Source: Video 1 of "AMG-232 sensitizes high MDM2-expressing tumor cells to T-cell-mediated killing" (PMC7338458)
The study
The authors co-culture human ovarian clear cell carcinoma lines carrying wild-type p53 with the cytotoxic human T-cell line TALL-104, and ask whether the tumor cells' level of MDM2, an E3-ubiquitin ligase that targets p53 for degradation, matters for T-cell killing.

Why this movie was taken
It compares two untreated lines chosen for their MDM2 level, OVTOKO (higher) and TOV-21G (lower). Four panels: OVTOKO top, TOV-21G bottom; co-culture with T cells left, tumor cells alone right. Cells appear in grey transmitted light. Red is ethidium homodimer-1 (1 µM), a cell-impermeant dye that labels dead cells. Tumor cells were plated overnight in a chamber slide, then T cells in suspension were added at two per tumor cell. Images were taken every 10 or 15 min for 8 or 12 h; which applies here is not stated. No clock or scale bar is visible; a label reads 32X.

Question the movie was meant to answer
Does cell death over time differ between the two lines, with and without T cells?

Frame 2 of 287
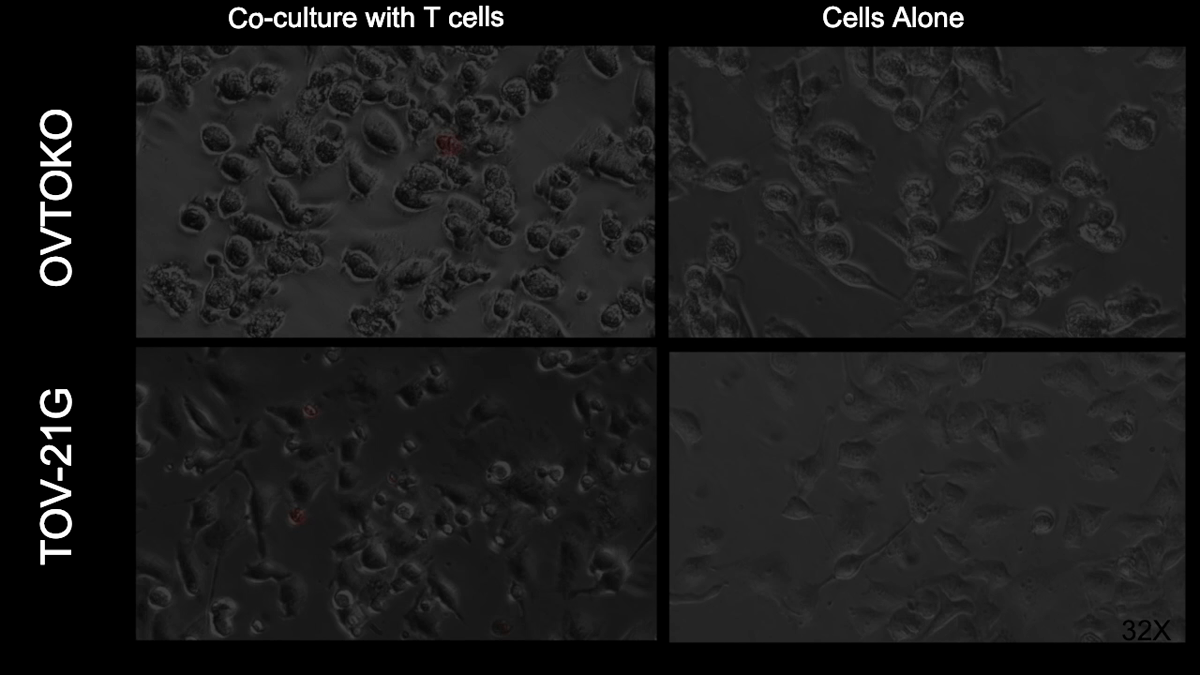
Two ovarian clear cell carcinoma lines, attached overnight, are meeting TALL-104 T cells, and nearly all cells still have intact plasma membranes. In other work, TALL-104 cells kill many tumor targets without MHC restriction: they dock, form a synapse and release perforin and granzymes, which trigger apoptosis. Because p53 can promote apoptosis and MDM2 marks p53 for degradation, the tumor cell's MDM2 level might alter how readily it dies; the OVTOKO (higher) and TOV-21G (lower) comparison probes this, although the lines differ in other ways too. Ethidium homodimer-1 reports a late step, binding DNA only once the membrane leaks, so a cell already committed to apoptosis can remain unlabelled.

Here the dye marks one cell or cluster in the OVTOKO co-culture and about four small cells or fragments with TOV-21G, two of them faint, which could be dead T cells or shrunken tumor cells. Neither tumor-only culture shows clear labelling, though the dim frame could hide weak signal. TOV-21G cells alone are mostly flat and spread; with T cells, small, round, bright-rimmed cells lie among and against them, probably TALL-104, since other movies of this study mark such cells as T cells. OVTOKO cells alone mix spindle and rounded shapes, whereas in co-culture many are compact, with granular clumps. That may reflect early T-cell attack, or simply looser attachment and T-cell clustering.

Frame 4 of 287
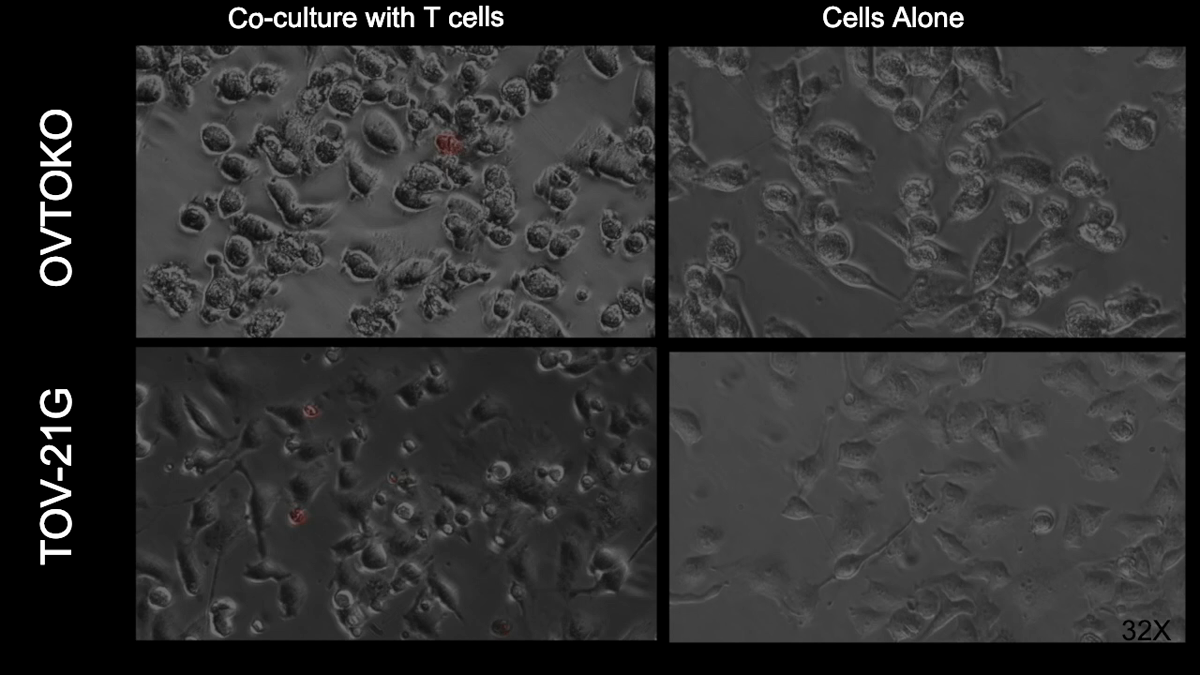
The cultures did not measurably advance: every cell I can follow keeps its position and shape while all four panels brighten together, so this is probably the movie fading in on a single time point. The stronger dye signal therefore cannot be read as new membrane rupture.

The clearer view confirms the starting state. The TOV-21G co-culture holds the same four or so ethidium-positive cells or fragments, two of them faint, and they were probably already leaky. OVTOKO with T cells still shows one labelled cluster, and both tumor-only cultures still lack clear labelling, which makes it less likely that dimness was hiding death there.

In the OVTOKO co-culture, ragged, granular cell clumps exclude the dye, so their membranes are probably still intact. They could be blebbing early in apoptosis, or be tumor cells covered by T cells; without motion, these cannot be separated. This serves as a starting point, with too few dead cells to compare the lines.

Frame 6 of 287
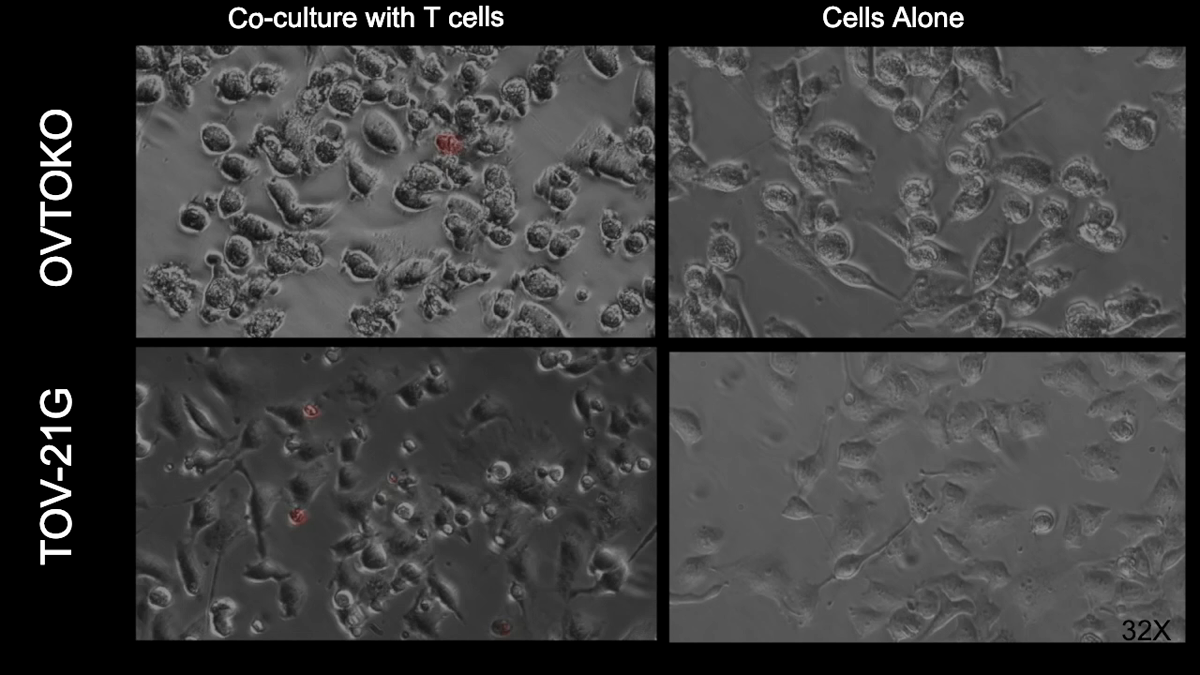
The cultures still show no biological change: every cell keeps its outline and its neighbours, and all four panels brighten together, so this is probably still the same time point fading in. Live T cells would normally shift or change shape within 10 to 15 minutes, and even the small round cells among the TOV-21G cells, probably TALL-104, stay exactly in place. The dye marks the same cells as before, one cluster with OVTOKO and about four cells or fragments with TOV-21G, so no new membrane rupture can be claimed.

The brighter view does sharpen one starting detail. In the OVTOKO co-culture, a rounded cell beside the ragged clumps carries a smooth knob on a short neck and excludes the dye. This could be a membrane bleb, made when cortical contraction pushes cytoplasm outward, or a small attached T cell; only later motion can separate them.

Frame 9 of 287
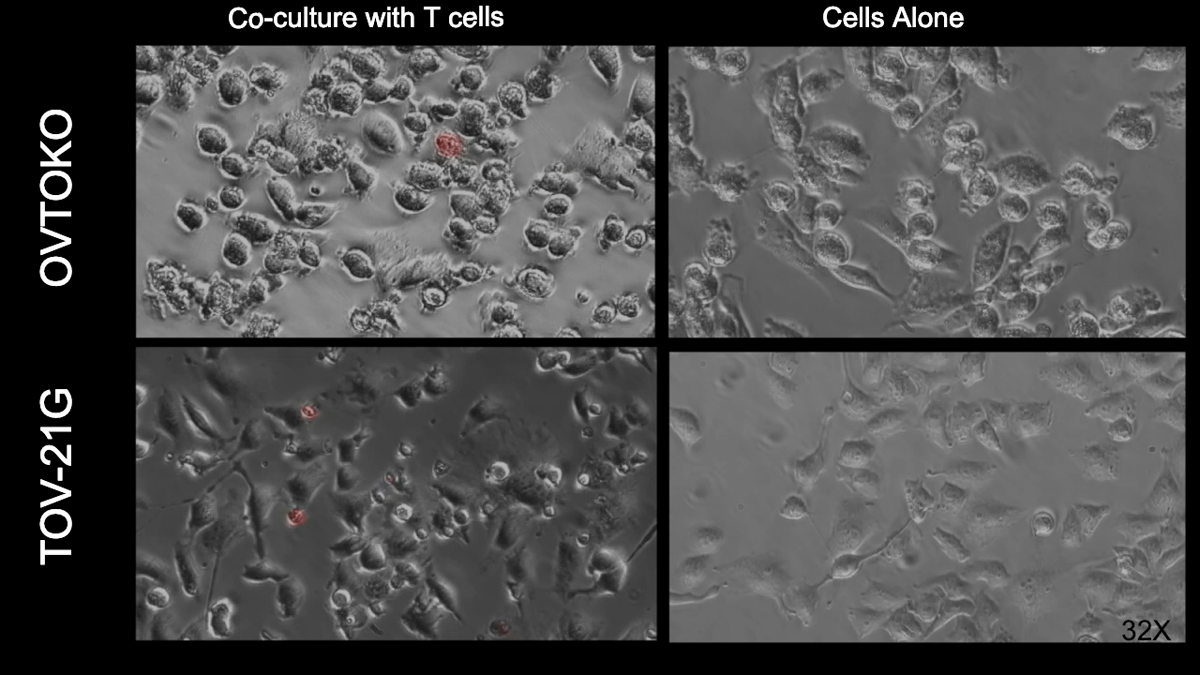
The cultures have now moved on by one time point, probably 10 or 15 minutes, and the clearest sign of early killing is in the TOV-21G co-culture. At its far edge, a flat tumor cell with a small round cell, probably TALL-104, pressed against it loses its smooth spread outline and turns granular, while excluding ethidium homodimer-1. Such contraction fits early apoptosis after granzyme delivery, though the movie shows contact, not the hit itself. Several small round cells nearby have changed position, as crawling T cells would.

OVTOKO cells with T cells also rearrange quickly. The rounded cell has lost its necked knob, and the ragged clump beside it has changed outline without labelling; the knob was either a bleb pulled back by the actin-myosin cortex or a T cell that crawled off. A small round body also appears beside a pair of elongated cells, perhaps an arriving T cell or a shed fragment.

The tumor-only cultures move too: OVTOKO cells shift against their neighbours, and one angular TOV-21G cell becomes rounder. Shape change alone therefore cannot be credited to T-cell attack. The dye marks essentially the same cells as before, so any killing under way has not yet reached leakage.

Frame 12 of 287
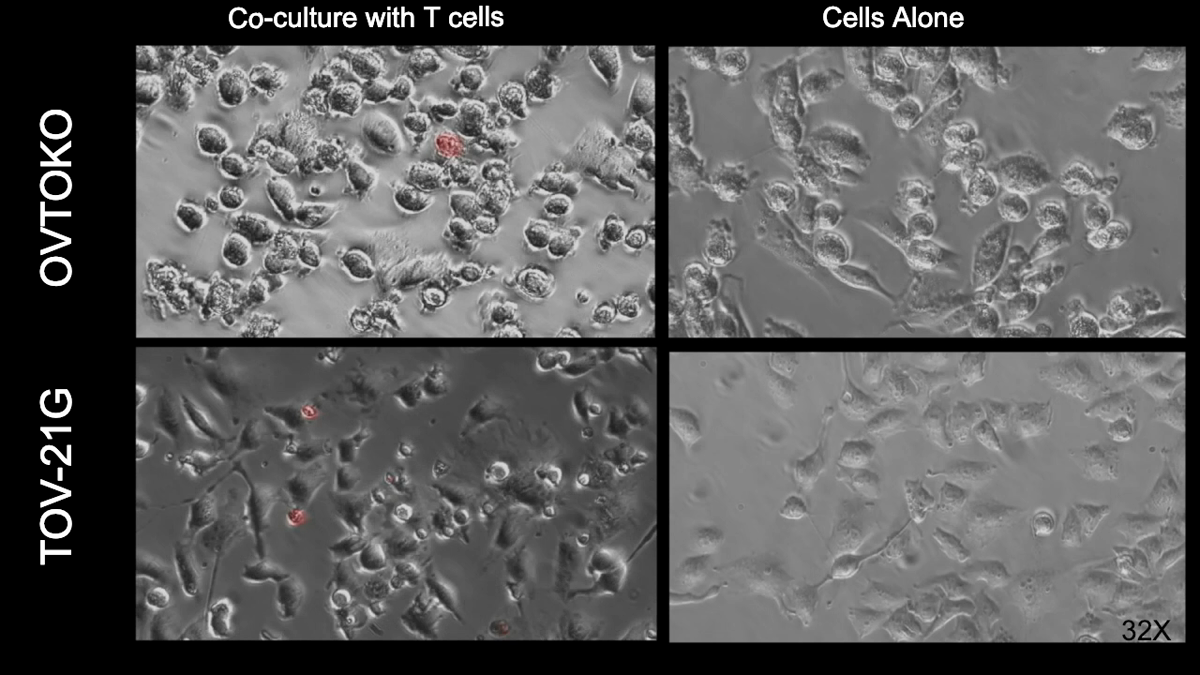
None of the four cultures visibly changed: every cell keeps its outline, position and neighbours, including the ragged OVTOKO clumps that had just rearranged. Because those clumps changed shape at the last step, a complete stop in all four cultures at once is not plausible biologically. The movie is probably holding one time point over several frames, so this stillness does not mean that T cells have paused or that tumor cells are resisting.

Ethidium homodimer-1 still marks the same OVTOKO cluster and the same few cells or fragments with TOV-21G, and no cell in either tumor-only culture. No further membrane rupture can be claimed, and the held image cannot show whether granzyme or caspase activity has begun inside intact cells. The small round body beside the paired OVTOKO cells also stays put, so whether it is a T cell or a fragment remains open.

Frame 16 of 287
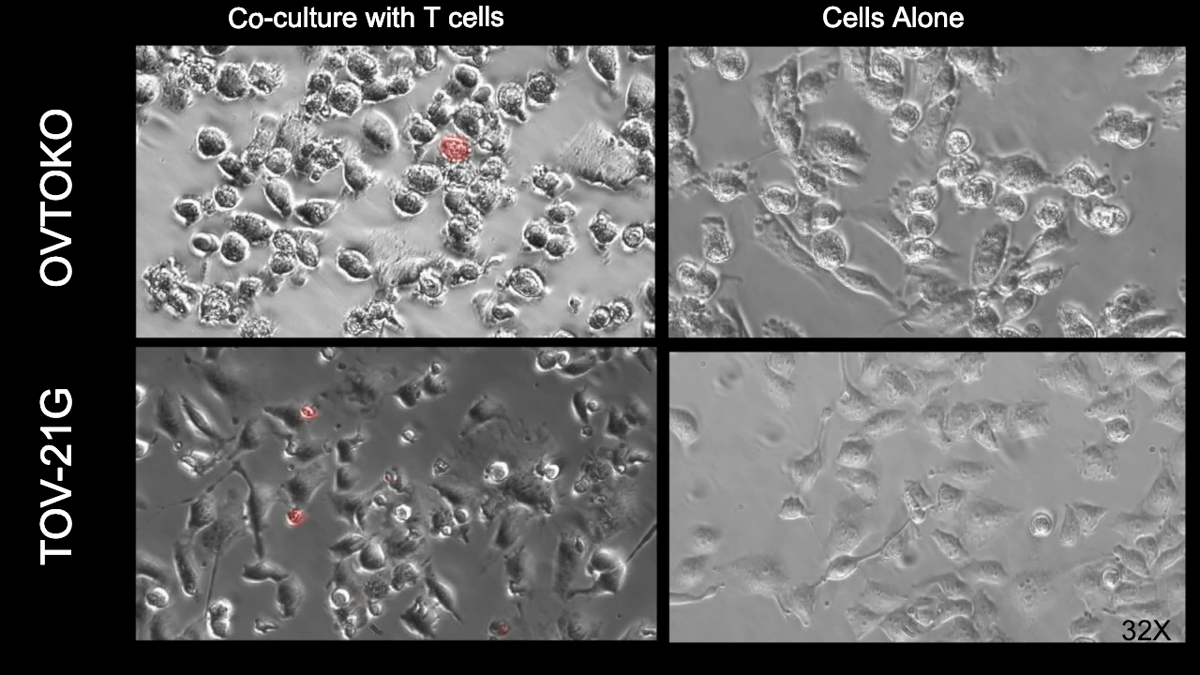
Probable killing in the TOV-21G co-culture moves a step further, then the movie holds that time point. The far-edge tumor cell that had lost its spread shape now bulges into rounded blebs and still excludes ethidium homodimer-1, with the small round cell, probably a T cell, still beside it. Contraction followed by blebbing with an intact membrane fits apoptosis before leakage. A barely visible, diffuse haze of dye also appears within another group, too faint to call a death.

OVTOKO cells and their T-cell partners rearrange rapidly. The small round body near the paired elongated cells no longer sits free; one of similar size now touches the ragged clump just beside it, which fits a T cell docking or a fragment swept up. A smooth oval body also appears against a rounded tumor cell, with a thin strand running toward another ragged clump; it may be a T cell or a bleb.

The existing ethidium-positive OVTOKO cluster is somewhat larger and stronger, so dye may be reaching more DNA there, but no separate cell has become labelled. OVTOKO cells alone also rearrange and round without labelling, so this motility is at least partly their own.

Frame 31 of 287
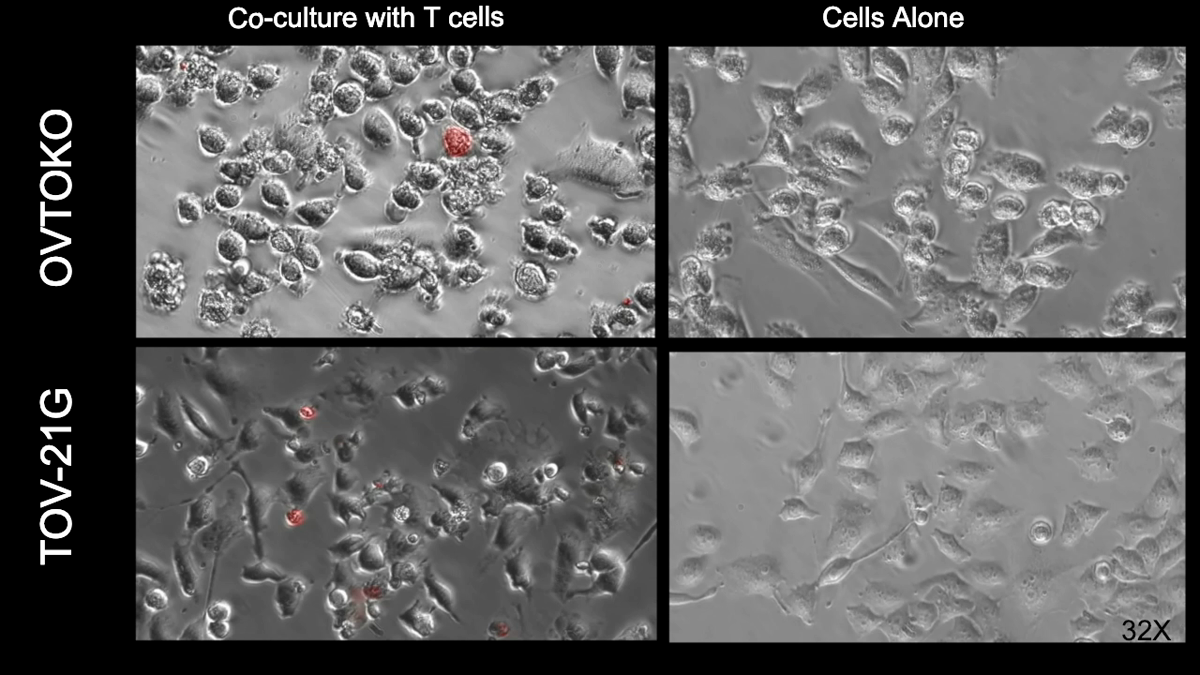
Membrane rupture now reaches new sites in both co-cultures over about three time points, probably 30 to 45 minutes, while both tumor-only cultures still show none. Beside OVTOKO, two ethidium-positive specks appear, small enough to be fragments or dying T cells. The older label, which I called a cluster, now looks like a single rounded cell whose stain has become stronger and more even, as expected when dye keeps reaching DNA through a leaky membrane.

Among TOV-21G cells, a diffuse labelled patch strengthens step by step, and a weaker label starts at the far edge beside the contracted cell. That contracted cell is now round and knobbly, and its small round companion has moved away. Elsewhere a tumor cell with a small, shape-changing body docked on it, probably a T cell, shrinks and puts out a pale, smooth balloon before taking up clear dye. In apoptosis, caspase-cleaved ROCK1 drives contraction and blebbing before leakage, so these cells may be dying in that order.

In the OVTOKO co-culture, a broad, thin sheet is replaced by a compact granular mass, through retraction or neighbours crowding over it. The label pattern fits T-cell-dependent killing, but counts remain too low to rank the lines.

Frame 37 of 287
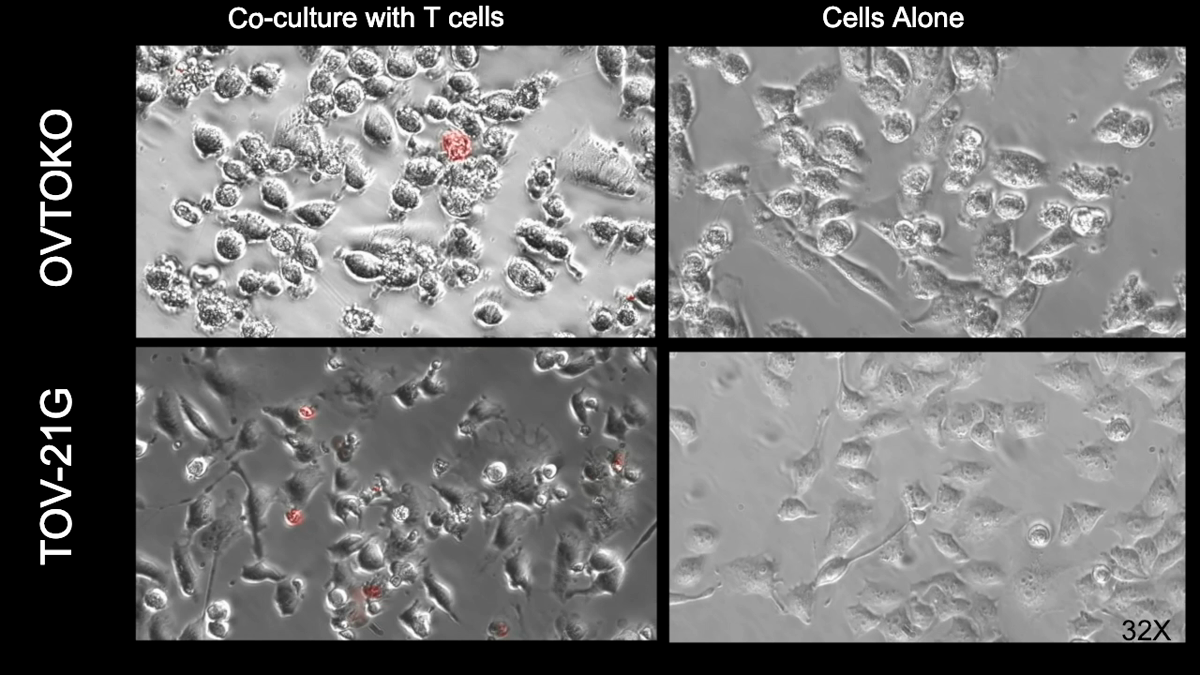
OVTOKO cells and their T-cell partners keep remodelling without adding another clearly dead cell, so contact and shape change are running ahead of membrane rupture. Beside a tight pair of cells, a long, blunt stalk has formed, while a stalk on a rounded cell near the ethidium-positive cell has gone. Crawling T cells often trail such a stalk, the uropod, but a tumor-cell retraction fiber or an elongated bleb could look similar. A granular round cell nearby becomes smoother and more oval while excluding dye, so granularity alone did not mean imminent death.

The dead OVTOKO cell's stain is patchy again, so the evenness I noted earlier was not steady progress; its leaky remains are probably being deformed or shifting in focus.

Among TOV-21G cells with T cells, one small labelled site strengthens, and a paired cell now carries a bright knob on a neck, either a bleb or an attached T cell. OVTOKO cells alone also rearrange, and neither tumor-only culture shows labelling.

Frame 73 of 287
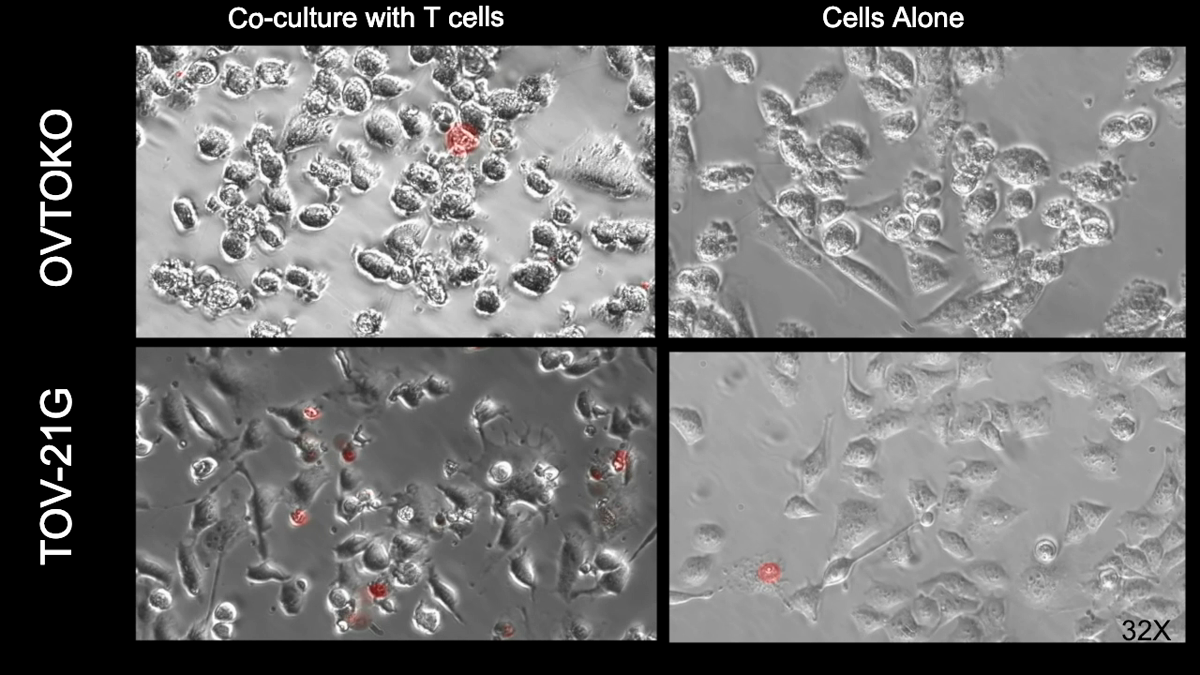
Membrane rupture is now spreading faster among TOV-21G cells with T cells than in the OVTOKO co-culture, and some of it completes a sequence that began with contact. The shrunken, ballooned cell with a small body docked on it takes up ethidium homodimer-1 strongly, while that body stays attached and keeps changing shape, as a living T cell would. At the far edge, the cell that contracted and blebbed beside a small round cell also becomes labelled, about five or six time points, probably 50 to 90 minutes, after it lost its spread shape. This is the best evidence so far for T-cell killing, although the T cells are identified only by appearance. Labelling also strengthens in the lower group.

TOV-21G alone now has its first death: a flat, spread cell's nuclear region goes from unlabelled to strongly labelled within about two time points, with no T cell present. Some co-culture death may therefore be background.

Among OVTOKO cells with T cells, no clear new whole-cell death appears. The already leaky cell briefly becomes larger and rounder, perhaps osmotic swelling after its membrane failed. Ragged clumps keep rearranging yet exclude dye.

The knob on the paired TOV-21G cells stretches across them, rounds up, then flattens or leaves, favouring a crawling T cell over a bleb, though without proof.

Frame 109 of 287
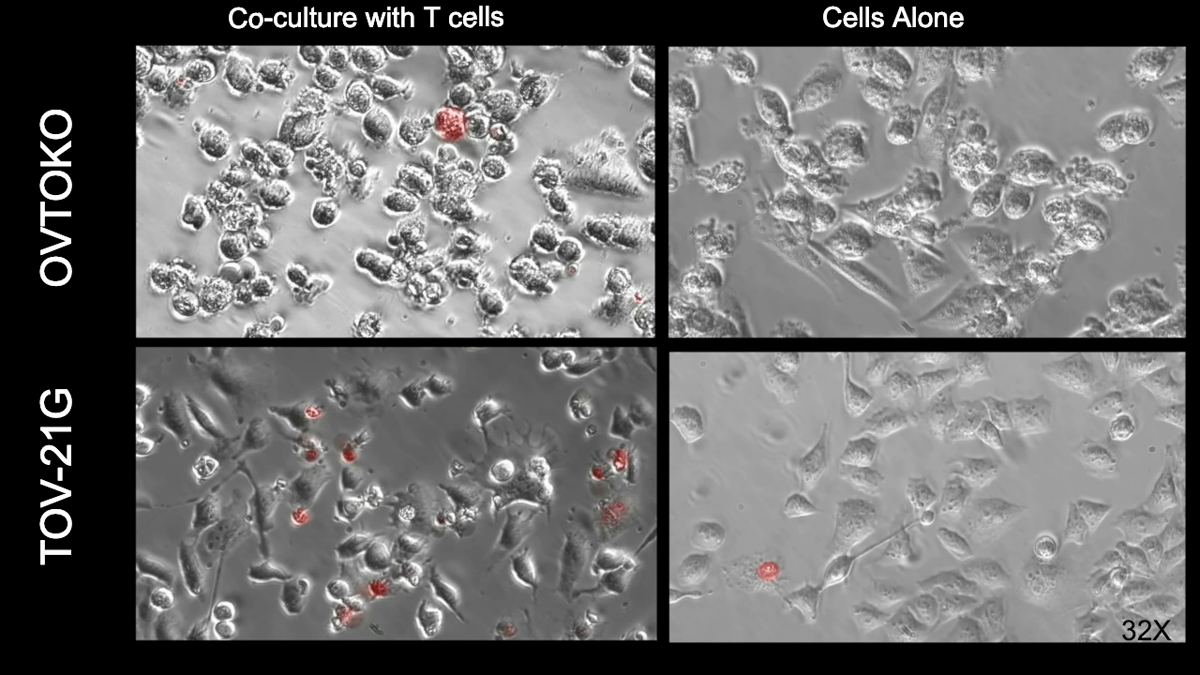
TOV-21G cells with T cells are now mostly advancing deaths already under way. Three faint sites, one in the upper group, one at the lower edge and one at the far side, take up more ethidium homodimer-1, as expected when dye keeps reaching DNA through leaky membranes. The far-side label is broad and diffuse, so it is more likely a tumor cell than a small T cell. TOV-21G alone keeps its single dead cell, so death remains more common with T cells present.

OVTOKO cells with T cells still have one large dead cell, which is jostled and reshaped among active, dye-excluding neighbours. Positive specks beside rounded cells shift without any whole cell becoming labelled, so they are probably fragments or small dying cells. In both co-cultures a slender body appears briefly and then leaves, probably a crawling T cell.

OVTOKO cells alone also form ragged, knobbly clumps without labelling. This weakens my earlier reading of such clumps as T-cell attack; the shape is at least partly intrinsic to this line.

